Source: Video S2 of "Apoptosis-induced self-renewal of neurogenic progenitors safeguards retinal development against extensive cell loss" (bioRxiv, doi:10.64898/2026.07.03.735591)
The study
The authors induce cell death in the retina of living zebrafish embryos, by heat stress or by a drug-activated enzyme, and film neurogenic progenitors that express Ath5.

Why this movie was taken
It follows single Ath5+ progenitors and their progeny in three conditions, shown as consecutive parts. Part 1: embryo injected with CFP-NTR RNA; metronidazole (10 mM, 16-28 hpf) kills NTR-expressing cells. Part 2: embryo injected with rx2:CFP-NTR DNA, giving mosaic NTR expression in the retina, with the same drug; the tracked cell is NTR-negative. Part 3: unperturbed control retina. In parts 1 and 2, membrane reporter Tg(ath5:GAP-RFP) is grey. In part 3, ath5:GFP-CAAX is grey and colour shows fluorescence intensity, apparently of ath5:GAP-RFP; the exact panel layout is unsure. Dots mark tracked cells. Light-sheet imaging, one stack every 5 min. Clock in hours:minutes, probably restarting with each part. Scale bar 10 µm.

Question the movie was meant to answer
How do tracked Ath5+ cells and their daughters move, and do they divide, in each condition?

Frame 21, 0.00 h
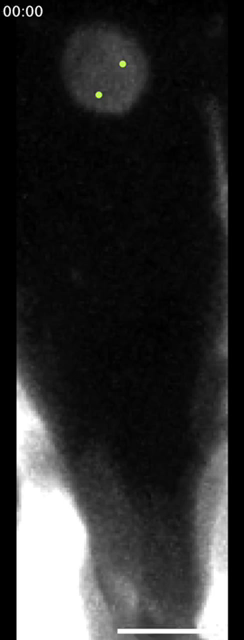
The retina at this stage is a pseudostratified neuroepithelium, with elongated progenitors spanning from the apical surface, beneath the pigment epithelium, to the basal surface facing the lens. From other work, their nuclei move along this axis and the cells round up apically to divide. Ath5 (Atoh7) switches on in neurogenic progenitors around their last cycles. Typically, an Ath5+ progenitor divides once at the apical side: one daughter often becomes a ganglion cell that moves its soma basally, while its sister becomes a photoreceptor precursor or another neuron. Here, nitroreductase converts metronidazole into a toxic product that kills cells, so the experiment asks whether losing retinal cells changes where Ath5+ daughters go and whether they divide again.

The tracked progenitor is probably in mitosis: it is spherical, roughly 8 µm across, and isolated at what I take to be the apical side, far from the strongly labelled cells. Its two dots probably mark the prospective daughters, although no cleavage furrow is visible yet. Its GAP-RFP is faint, consistent with recent ath5 activation. The much brighter cells at the opposite, presumably basal, end have accumulated more reporter and are probably older, differentiating ganglion cells. Cell death itself is not visible in this crop.

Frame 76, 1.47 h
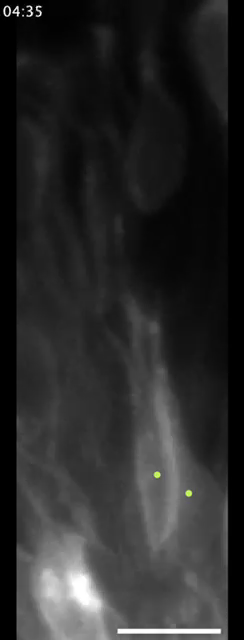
The progenitor has divided, and both daughters have carried their somata basally instead of parting toward opposite sides of the epithelium. By 00:45 on the movie's clock, two stacked somata have left the apical side, with a process still reaching up to a bulbous apical end, so the tissue attachment survives the division. They travel in contact, covering about 35 µm in the first three hours. Then progress becomes uneven: at 03:50 one sits slightly more apically, before both lie side by side near the basal zone at 04:35.

The sustained early travel suggests active translocation, which in ganglion cells depends on stabilised microtubules, though crowding could also push somata. A shared basal trip does not yet prove two ganglion cells, because photoreceptor precursors also move basally before returning apically. Neither daughter visibly rounds up to divide again. More cells around them now show GAP-RFP, consistent with spreading neurogenesis, but the dimming of the bright neighbours probably reflects display rescaling, so brightness cannot report ath5 levels.

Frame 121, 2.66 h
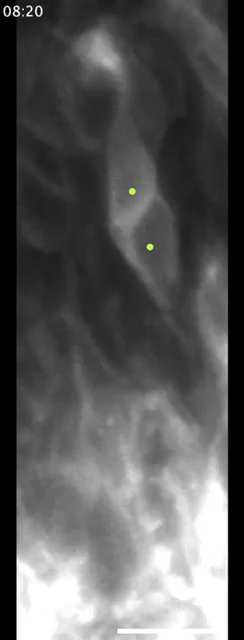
One of the daughters has returned to the apical side and divided again, so this Ath5+ lineage did not leave the cell cycle after its first division. From 05:10 the sisters separate: one stays deep and loses its dot after 05:40, leaving its fate open, while the other climbs about 30 µm in two hours. Its soma keeps both an apical and a basal process and speeds up, reaching the apical end by 07:05. That directed ascent resembles premitotic (G2) migration, which depends on actomyosin in other zebrafish retinal work (PMC2791877).

The basal process thins as the cell rounds into a sphere about 9 µm across by 07:15-07:25. At 07:30 two overlapping round outlines replace it, each with its own dot, so mitosis and cleavage are caught directly. By 08:20 a membrane separates two stacked cells that have already moved about 13-15 µm basally together. The interval of about 7.5 hours fits another cycle. The main alternative is a committed photoreceptor precursor, since these also divide at the apical side (PMC5767219). Cell loss could favour this extra division, but one lineage cannot show that. Basally, reporter-rich cells now form a dense zone, probably the emerging ganglion cell layer.

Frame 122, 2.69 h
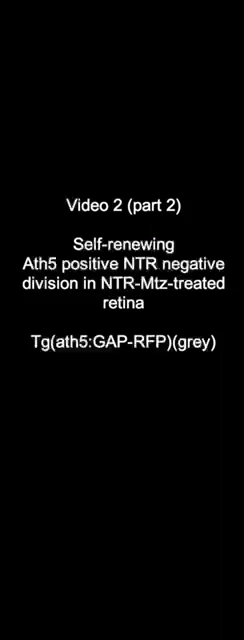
No cells are shown here: part 1 has ended and a title card opens part 2, so the fate of the last two tracked daughters stays open after 08:20.

The new retina is a mosaic in which only some cells carry nitroreductase and should be killed by metronidazole. The tracked Ath5+ cell is NTR-negative, so it should not make the toxic product itself. If its lineage also re-enters the cycle, sublethal damage inside the dividing cell becomes a less likely cause, and a response to dying neighbours, through signals or freed space, becomes more plausible. Toxic product leaking from neighbours would still be an alternative.

The authors label this division "self-renewing", meaning that an Ath5+ cell yields at least one daughter that remains a progenitor. That is their interpretation; the evidence to look for is a daughter returning apically and dividing again.

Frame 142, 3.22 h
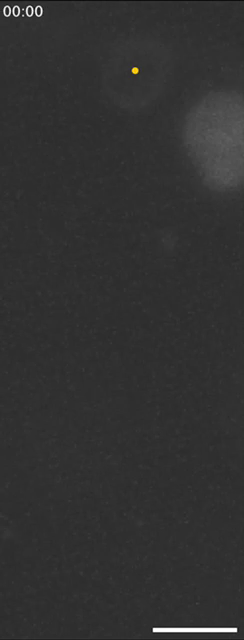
The tracked NTR-negative progenitor in this second retina is probably rounded up for an apical division that has not yet split it. GAP-RFP outlines a closed sphere about 8 µm across with a darker interior, marked by a single dot and lying near what I take to be the apical end. No furrow or basal process is visible, although thin processes could be lost at this low signal. The faint membrane label suggests that ath5 came on recently, as in part 1.

Few cells here carry detectable reporter, and no labelled basal layer has formed, so this patch is probably at the beginning of neurogenesis. The brighter round neighbour, about 11 µm tall, fills almost evenly instead of showing a rim. It could be another rounded Ath5+ cell out of focus or a dying cell, but it shows no fragmentation. NTR is not displayed, so neither the tracked cell's NTR status nor the killed neighbours can be checked here.

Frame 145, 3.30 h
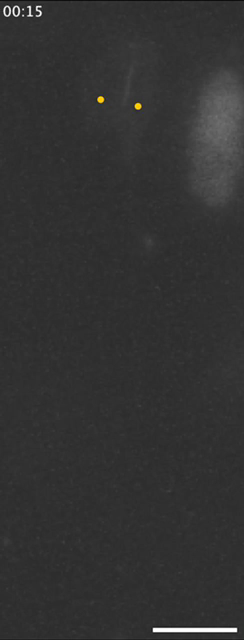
The NTR-negative progenitor has now divided, confirming the rounded cell of the last note as mitotic. Two dots about 5 µm apart replace the single one by 00:05, and by 00:10 a thin GAP-RFP partition lies between them, so cytokinesis takes only minutes. This partition probably shows best because two sister membranes meet there edge-on.

It runs roughly along the apicobasal axis, placing the sisters side by side. In other neuroepithelia, such a cleavage lets both daughters inherit apical contact, though that contact is not resolved here and orientation alone does not predict fate. Both dots then shift about 3 µm basally together in ten minutes, perhaps the start of joint translocation as in part 1, but still small enough to reflect re-elongation after mitosis.

The brighter neighbour stretches from a rounded shape to a spindle about 16 µm long. That weakens the dying-cell reading and fits an Ath5+ cell leaving mitosis, although its own division is not visible.

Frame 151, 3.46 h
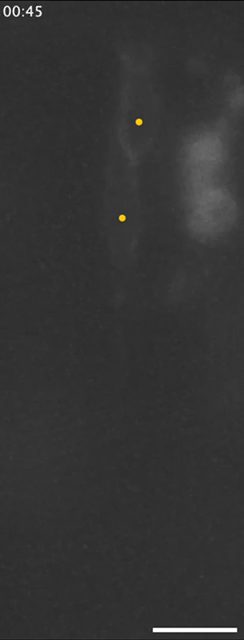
The NTR-negative daughters are now moving basally out of step, so their side-by-side arrangement at division has become a stack. If the dots keep the same sister order, the leading soma has moved about 14 µm basally in 30 minutes and its sister only about 2 µm. The leader's progress is uneven, with almost 6 µm covered in the last five minutes, while the trailing soma rises slightly until 00:30 and then turns basally. The leader's displacement now exceeds what re-elongation after mitosis should produce and fits active translocation, although crowding could contribute.

GAP-RFP shows their shared border slanting beneath the trailing soma, with faint membrane extending apically and basally, so both daughters probably remain elongated within the epithelium. This stack resembles part 1 at the same clock time, but early asymmetry does not predict fate.

The brighter neighbour resolves into two stacked lobes from 00:30 that also shift basally. They are probably sisters of a recent division, though two overlapping cells are possible.

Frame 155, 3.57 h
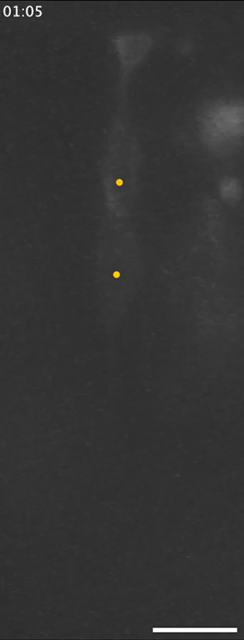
Both NTR-negative daughters are now translocating basally in step, the trailing sister having caught the pace of the leader. Each soma gains about 7 µm in 20 minutes, and they stay 11-12 µm apart; a small shared backward step at 00:55 could be tissue drift. The apical end holds its place while the somata leave it, so this is movement within elongated cells, not a shift of the whole tissue.

By 01:05 GAP-RFP shows a thin apical process ending in a widened foot, so at least one sister keeps the apical attachment that was unresolved at division. In other zebrafish work, such attachment supports efficient ganglion cell translocation through stabilised microtubules, which probably operate here too. As in part 1, joint basal travel does not settle fate.

The neighbour's two lobes spread until 01:00, then give way to smaller bright bodies at 01:05. A change of optical plane is likely, but fragmentation cannot be excluded.

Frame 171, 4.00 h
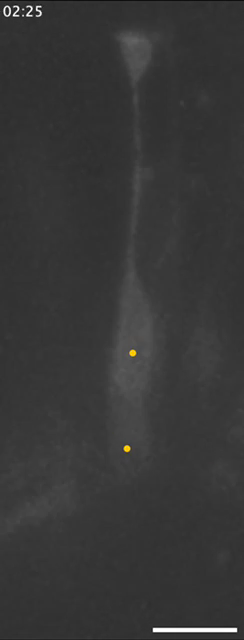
Both NTR-negative daughters continue to translocate basally, first in turns and then together again. The leader gains about 7 µm by 01:20 and then nearly stalls until 01:55. Meanwhile the trailing soma slips back apically until 01:30, stretching their spacing to almost 20 µm, before gaining about 8 µm. From 01:55 to 02:25 both run basally, the leader by about 12 µm and its sister by 13 µm, ending 11-12 µm apart. Because one sister pauses while the other moves early on, tissue drift is unlikely. Each soma is probably driven by its own cytoskeleton, although local crowding could also set the pauses.

The apical foot stays in place while its process thins and lengthens to over 20 µm, so at least one daughter remains anchored. GAP-RFP also shows a strand bridging the separated somata, either the leader's apical process or the trailing cell's basal one. The trailing sister's stronger label could reflect focus, so it does not establish different fates.

Neither daughter has returned apically or divided. Near the leader, an oblique labelled band emerges, possibly the first basal Ath5+ cells or processes.

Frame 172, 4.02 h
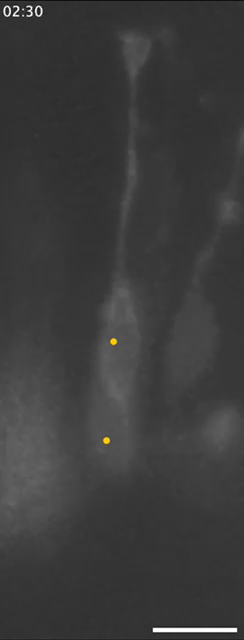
Both NTR-negative daughters have paused over these five minutes. Their somata stay 37-38 and about 49 µm from the apical end, still about 11-12 µm apart, so the trailing sister's catch-up run has ended for now. Holding position without slipping back suggests that they remain braced by their attachments and packed neighbours, but a single interval cannot separate arrest from one of the brief stalls seen earlier. The apical foot and its roughly 25 µm process persist. GAP-RFP now shows an oblique border between the somata, probably their membranes in contact.

A neighbouring cell with a spindle-shaped soma and a beaded apical process is clearer, suggesting another Ath5+ cell that is translocating or differentiating while attached. Its sudden clarity, with the diffuse glow on the other side, points to a different optical plane, since ath5 expression could not build up so much membrane reporter in five minutes. The oblique basal band has gone too, so it no longer supports new basal cells in this patch.

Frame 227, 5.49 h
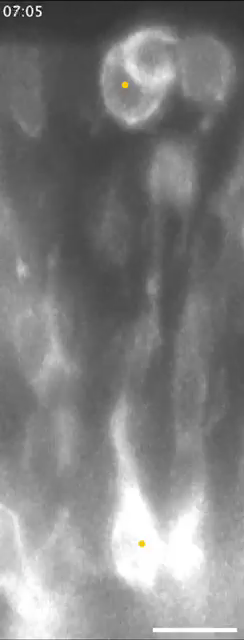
The NTR-negative sisters first exchange places and then take opposite paths: one has returned to the apical surface and is rounding up, probably for a second division, while the other has settled basally. From 02:40 the former leader retreats about 8 µm as its better-labelled sister descends past it. They lie side by side at 02:50, and by 03:15 the former trailing cell is probably the deeper one. So leading the descent did not commit the first cell to the basal side. After 04:00 the upper cell, dimmer and probably the former leader, climbs some 38 µm, fastest between 04:45 and 05:35 (about 20 µm), then slows near the surface. By 07:05 its GAP-RFP outline is rounded. It still carries one dot, so the smaller ring overlapping it, perhaps part of a neighbour already rounded there, does not establish division.

This ascent resembles part 1 and fits actomyosin-driven G2 migration. The seven hours since birth suggest a full cycle, although photoreceptor precursors also divide apically in zebrafish (PMC5767219). If the cell truly lacks NTR, signals or space from dying neighbours could favour re-entry, though the control is needed.

The basal sister sinks about 13 µm after 03:15, keeps a tapering apical process and is far brighter than its sibling, probably a differentiating ganglion cell.

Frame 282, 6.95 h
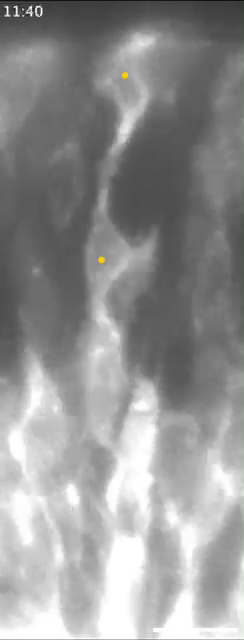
The NTR-negative lineage has divided a second time, so this Ath5+ daughter had stayed in the cycle, as in part 1. From 07:10 to 07:25 it is a sphere at the apical surface that keeps a thin, deep-reaching basal process through mitosis. At 07:30, about 7.4 hours after its birth, it splits into two side-by-side daughters about 5.5 µm apart, with strong GAP-RFP where they meet. They first translocate basally together, by about 17 and 10 µm by 09:25, then diverge. The leader reaches 31-33 µm depth by 10:50 and slips back several micrometres, while its sister reverses and is within about 5 µm of the apical surface by 11:40.

The returning daughter keeps an apical foot and a thick basal process and has not rounded. Staying shallow and returning early fits a photoreceptor precursor. The same shape appears in the authors' canonical control division, where the apical daughter never goes deeper than about 13 µm. Its sister pauses mid-depth with a branch-like side extension; it could be an inhibitory interneuron precursor, if the extension is its own.

The first basal sister is no longer tracked after 07:25, but reporter-rich cells with apical processes now crowd that zone, consistent with a growing ganglion cell layer. Whether neighbour death promotes re-entry still needs the control.

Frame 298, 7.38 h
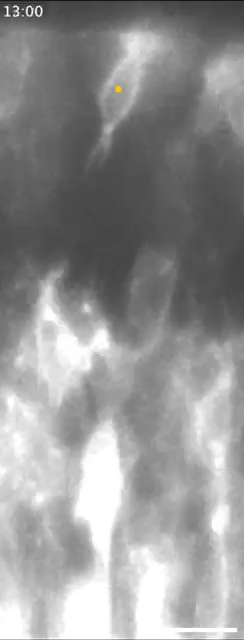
The two daughters of the second division are now parting for good. One keeps its place at the apical surface, while its sister moves basally and appears to let go of that surface. The apical soma holds at about 4-8 µm depth on a broad foot. The GAP-RFP-labelled strand that joined it to its sister thins and breaks at about 12:05, after which its basal end rounds briefly and then tapers to a short forked tip. Five and a half hours after birth it has not rounded into a sphere or divided, which suits a photoreceptor precursor.

The sister sinks about 7 µm by 12:35. From 12:05 its apical tip withdraws about 11 µm while the soma moves only about 4 µm, so the process itself shortens. This looks like detachment and retraction. Inhibitory neuron precursors retract their apical process in mid-retina in other zebrafish work (PMC4529032), but the basal neuron of the authors' canonical control division also loses its apical strand about four hours after birth, so a late ganglion cell remains possible. The sister then loses its dot among brighter cells, so its final position is open. The bright, irregular body there at 13:00 cannot be assigned to it.

A weakly labelled zone separates apical from deep Ath5+ cells, consistent with early layering.

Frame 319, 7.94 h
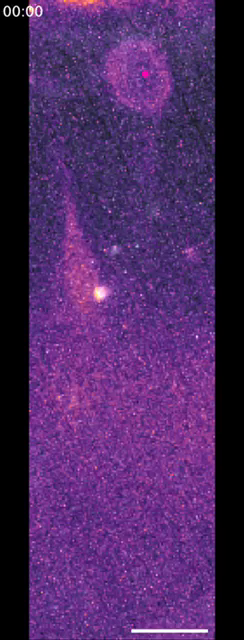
Part 3 opens in an unperturbed retina, where the tracked Ath5+ progenitor is probably rounded up for an apical division. GAP-RFP outlines a near-sphere about 9 µm across with a darker interior, marked by a single dot near the presumed apical surface, and no furrow is visible. A faint strand beneath it may be a thin basal process kept through rounding, though it barely exceeds the noise. The weak label suggests recent ath5 activation, as in the other parts, but its intensity cannot be compared with theirs.

A neighbouring Ath5+ cell has a deeper, spindle-shaped soma with a tapering apical process, as in a translocating or differentiating cell. The compact bright spot beside it could be debris or a reporter aggregate.

The authors call this control division "self-renewing" too. If a daughter returns and divides again, induced death is not required for re-entry, weakening my earlier suggestion; it could still change how often re-entry happens. Part 2's last two daughters remain without confirmed fates.

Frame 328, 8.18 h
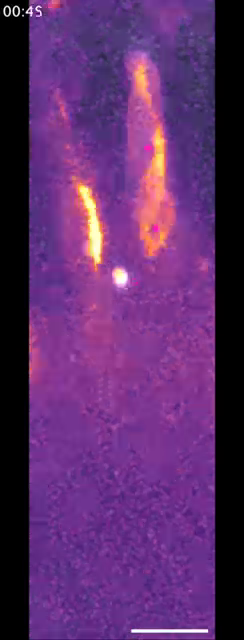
The control progenitor has divided, confirming the mitotic reading, and its daughters are already translocating basally as a stack. At 00:05 two round daughters lie side by side about 6 µm apart, with the membrane reporter marking a partition along the apicobasal axis between them. By 00:10 a strand continues about 8 µm beneath them, so the faint basal process suspected earlier was probably real and kept through mitosis. By 00:45 one soma has gained about 17 µm since 00:10 and its sister about 7 µm. The leader stalls between 00:30 and 00:40, then resumes.

The apical end stays in place while the somata descend, so the cells move within a retained attachment. The strongly labelled border slanting past the trailing soma is probably the leader's apical process pressed against its sister.

The same sequence in all three parts suggests that paired basal departure is normal Ath5+ behaviour and does not require induced death. It is probably driven by the cells' own cytoskeleton; stabilised microtubules support it in Ath5+ progenitors in other work (PMC7679139). It does not yet show re-entry into the cycle. The neighbour's very bright basal body at 00:30 is probably another optical plane, since it is gone by 00:40.

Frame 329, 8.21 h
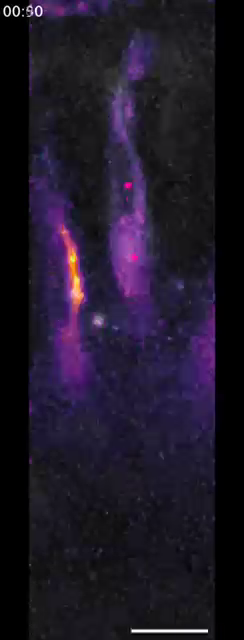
The control daughters have probably paused. Both dots sit 4-5 µm more basally than at 00:45, but the neighbouring Ath5+ cell and the compact spot between them shift 5-6 µm the same way, with the same sideways displacement. Sample drift or a change of crop therefore explains the apparent descent. Relative to the neighbours, the sisters hold position or slip back by 1-2 µm, still stacked about 9-10 µm apart. Such stalls interrupted the paired departures in parts 1 and 2 too.

The strand along the trailing soma now runs into the leader's apical side, strengthening its reading as the leader's apical process. Label continues about 8 µm beyond the swelling I took as the apical end, so that swelling may not be the true surface attachment, although another cell's process could overlap it.

The abrupt dimming, shared with the background, reflects display or channel balance rather than reporter loss in five minutes.

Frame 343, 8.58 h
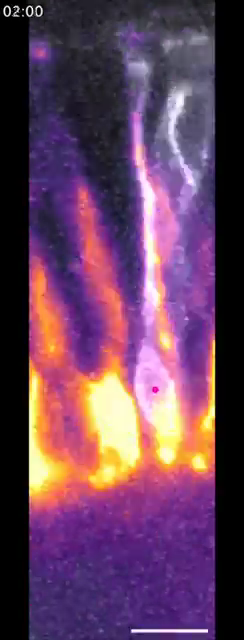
Both control daughters have carried their somata to the deep Ath5+ cells, so the earlier pause was temporary. Until 01:25 the sisters descend in small, uneven steps. By 01:35 the leader gains about 9 µm and its sister about 6 µm, while an adjacent cell barely shifts, so this is active translocation rather than drift. The trailing sister then catches up, with about 10 µm more by 01:45, when both are deep and stacked about 10 µm apart. Only one dot remains from 01:50. Its steady path continues that of the trailing sister, so the leader is probably the one lost, at the basal border. An unmarked swelling about 20 µm more apically lies well above both last positions and is probably another cell.

The tracked soma, about 42 µm from its apical foot, keeps a thin process running up to it, so it is still anchored there. It could be settling as a ganglion cell, but in part 1 and part 2 a daughter turned back from similar depths.

The neighbours' GAP-RFP jump is too fast for expression and probably reflects focal plane or display. Their strong label still fits older, differentiating cells.

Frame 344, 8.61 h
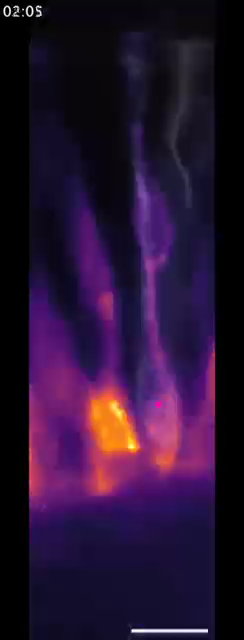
The tracked control daughter has settled or paused deep in the retina rather than starting back toward the apical surface. Its dot lies only about 2 µm more basally, and the upper edge of the neighbouring deep cell shifts by a similar amount, so active movement is not established. The soma, now about 44 µm from its apical foot, tapers into the same thin process and ends at the basal border of the Ath5+ cells. Holding there while anchored suits an early ganglion cell, but daughters in parts 1 and 2 also paused deep before one of them returned.

With the overall signal dimmer, the swelling 24 µm above shows a rounded basal edge and a soma-like outline pressed against this process. That strengthens its reading as a separate cell. It is unlikely to be the untracked sister, which was last marked deeper than the tracked soma. No cell rounds up or divides. The field-wide dimming is too abrupt for reporter loss and again probably reflects display or channel balance.

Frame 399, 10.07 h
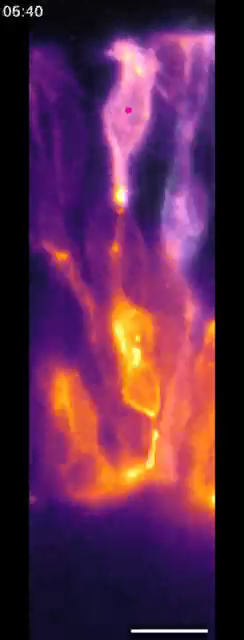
The control daughter has turned around and climbed back to the apical side, so its deep stop was a pause and my early ganglion cell reading was wrong. It holds depth until about 03:00, then gains 12 µm by 03:25, hovers to 04:40, and rises another 28 µm by 06:40, while the basal border barely shifts. It ends about 9 µm below the apical surface, spindle-shaped on a broadened foot, its basal process tapering to a thin, beaded strand that may overlap another cell's process. The neighbouring cell that swelled above it climbs to the surface sooner, by about 03:00, and stays there.

Since no cells were deliberately killed here, apical return does not require induced death. At 6.5 hours after birth, the timing resembles the G2 ascents before second divisions in parts 1 and 2. A photoreceptor precursor remains possible, because in zebrafish these too are seen deeper before they divide apically (PMC5767219); actomyosin could drive either ascent.

A strongly labelled deep cell sends a thin process down to the basal border, probably a ganglion cell with an early axon. The sister's fate remains open.

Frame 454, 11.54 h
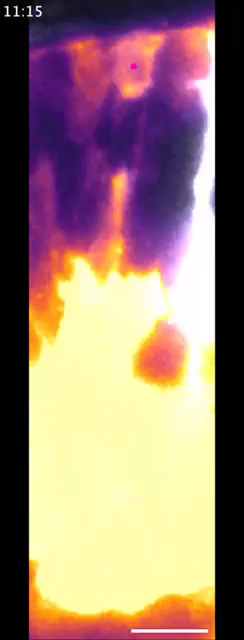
The unperturbed lineage has divided a second time, so Ath5+ re-entry into the cycle does not require induced death. The returned cell rounds at the surface by 06:55 and stays spherical, about 8-9 µm across, until 07:15, keeping a thin basal process. At 07:20 two daughters about 6 µm apart replace it, first as an upright stack. The interval of about 7.25 hours matches parts 1 and 2, so its ascent was premitotic. A committed photoreceptor precursor's own division is the main alternative. Cell loss could still change how often this happens.

Both daughters first sink a few micrometres, then part. By 10:30 they are 22 µm apart. The apical sister is back within about 4 µm of the surface, becoming broad and compact, as in a photoreceptor precursor. The deeper sister loses its dot after 10:50. A blunt tip there, about 16-18 µm below the surface by 11:15 and perhaps its own, would fit apical detachment, as in inhibitory neuron precursors.

A neighbour rounds up apically at 08:50-09:05 above two thin basal processes, probably for mitosis. Display saturation hides deep cells and exaggerates layer growth.

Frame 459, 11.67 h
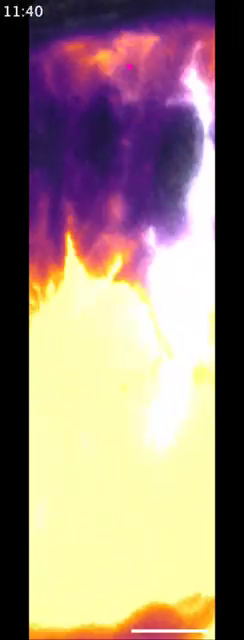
The apical control daughter holds its place at the surface while its basal end reshapes, which suits a photoreceptor precursor settling there, although about four hours is too soon to exclude another cycle. Its soma stays about 4-5 µm deep, never rounds up, and its compact wedge stretches from about 8 to 11 µm by 11:25. By 11:35 it tapers into a thin strand running toward the deep cells, then looks blunter again. It may therefore keep a basal process too thin to show consistently, or overlap another cell's.

The blunt-tipped cell, possibly the untracked sister, has a small bead above it at 11:20, and its visible tip drops about 4 µm by 11:25. The tip is back near its earlier height by 11:35, only fainter, so this is a fluctuation or change of plane rather than a lasting retraction. Apical detachment of this cell is therefore not established here, and kinship is unproven.

The weakly labelled rounded body among the deep cells shrinks from view, probably through focus or saturation rather than death. Strong GFP-CAAX alongside probably belongs to other Ath5+ cells.

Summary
Ath5+ progenitors are elongated cells of the retinal neuroepithelium. Other work shows that they divide apically before daughters become neurons. All three tracked progenitors divided at or soon after their clips' start, most clearly in parts 2 and 3 (one rounded cell, then two by 00:05). Their daughters translocated basally as stacked, stop-and-go pairs, with at least one process still reaching the apical side. One daughter then reversed and climbed back: from 05:10 in part 1, after 04:00 in part 2 and from 03:00 in part 3. It rounded into a sphere at the apical surface and divided: two daughters appear at 07:30, 07:30 and 07:20 respectively. In part 2 its sister settled basally, probably as a ganglion cell; in parts 1 and 3 the sister was lost deep in the retina. In parts 2 and 3 the second-generation daughters parted, one staying apical while its sister stayed deeper; in part 2 the deeper one visibly withdrew its apical process. Actomyosin probably drives the ascent (PMC2791877) and stabilised microtubules the descent (PMC7679139), but neither was tested here. Spreading reporter fits ongoing neurogenesis.

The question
The movie answers this clearly for movement and for division. In every condition a progenitor divides, its daughters travel basally, and one returns apically and divides again 7.25-7.5 hours later. Key frames are part 1 at 07:15-07:30, part 2 at 00:00-00:10 (first division) and 07:10-07:30 (sphere with a thin basal process, then two cells), and part 3 at 00:05 and 06:55-07:20. Rounding and its replacement by two cells are seen directly each time. Whether the returning cell was still a progenitor or already a committed photoreceptor precursor, which also divides apically (PMC5767219), is not shown by any marker. Because the control does the same, induced death is not required. One lineage per condition cannot show whether death makes such divisions more frequent, and neither death nor NTR is visible.

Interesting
First, the future dividing daughter makes a deep detour, to about 40-50 µm below the surface in all three parts, before returning. In the authors' canonical control division (Video S1) the daughter that stays apical goes no deeper than about 13 µm. In part 2 the returning cell was probably the former leader, overtaken by its sister at depth. Fate may therefore stay open after basal travel, or basal cues may influence it. I am confident of the path, not the cause. Test: image a cell-cycle reporter with ath5, and block the descent in single cells.

Second, second-division sisters part in parts 2 and 3, much as the sisters of the canonical control division do: one holds the apical surface on a broad foot while the other leaves it. The extra division may thus postpone the usual neurogenic one, giving a photoreceptor precursor and a more basal neuron. Confidence is good for the parting, moderate for detachment in part 2, and low for detachment in part 3 and for fate. Test: follow Crx, Ptf1a and ganglion cell reporters longer, with an apical junction marker.

Third, first-division sisters often pause independently while close together, and sometimes run in step. Each may use its own motor, or they may obstruct one another. Confidence is moderate; crowding remains possible. Test: ablate one sister, or destabilise microtubules in one, and track the other.

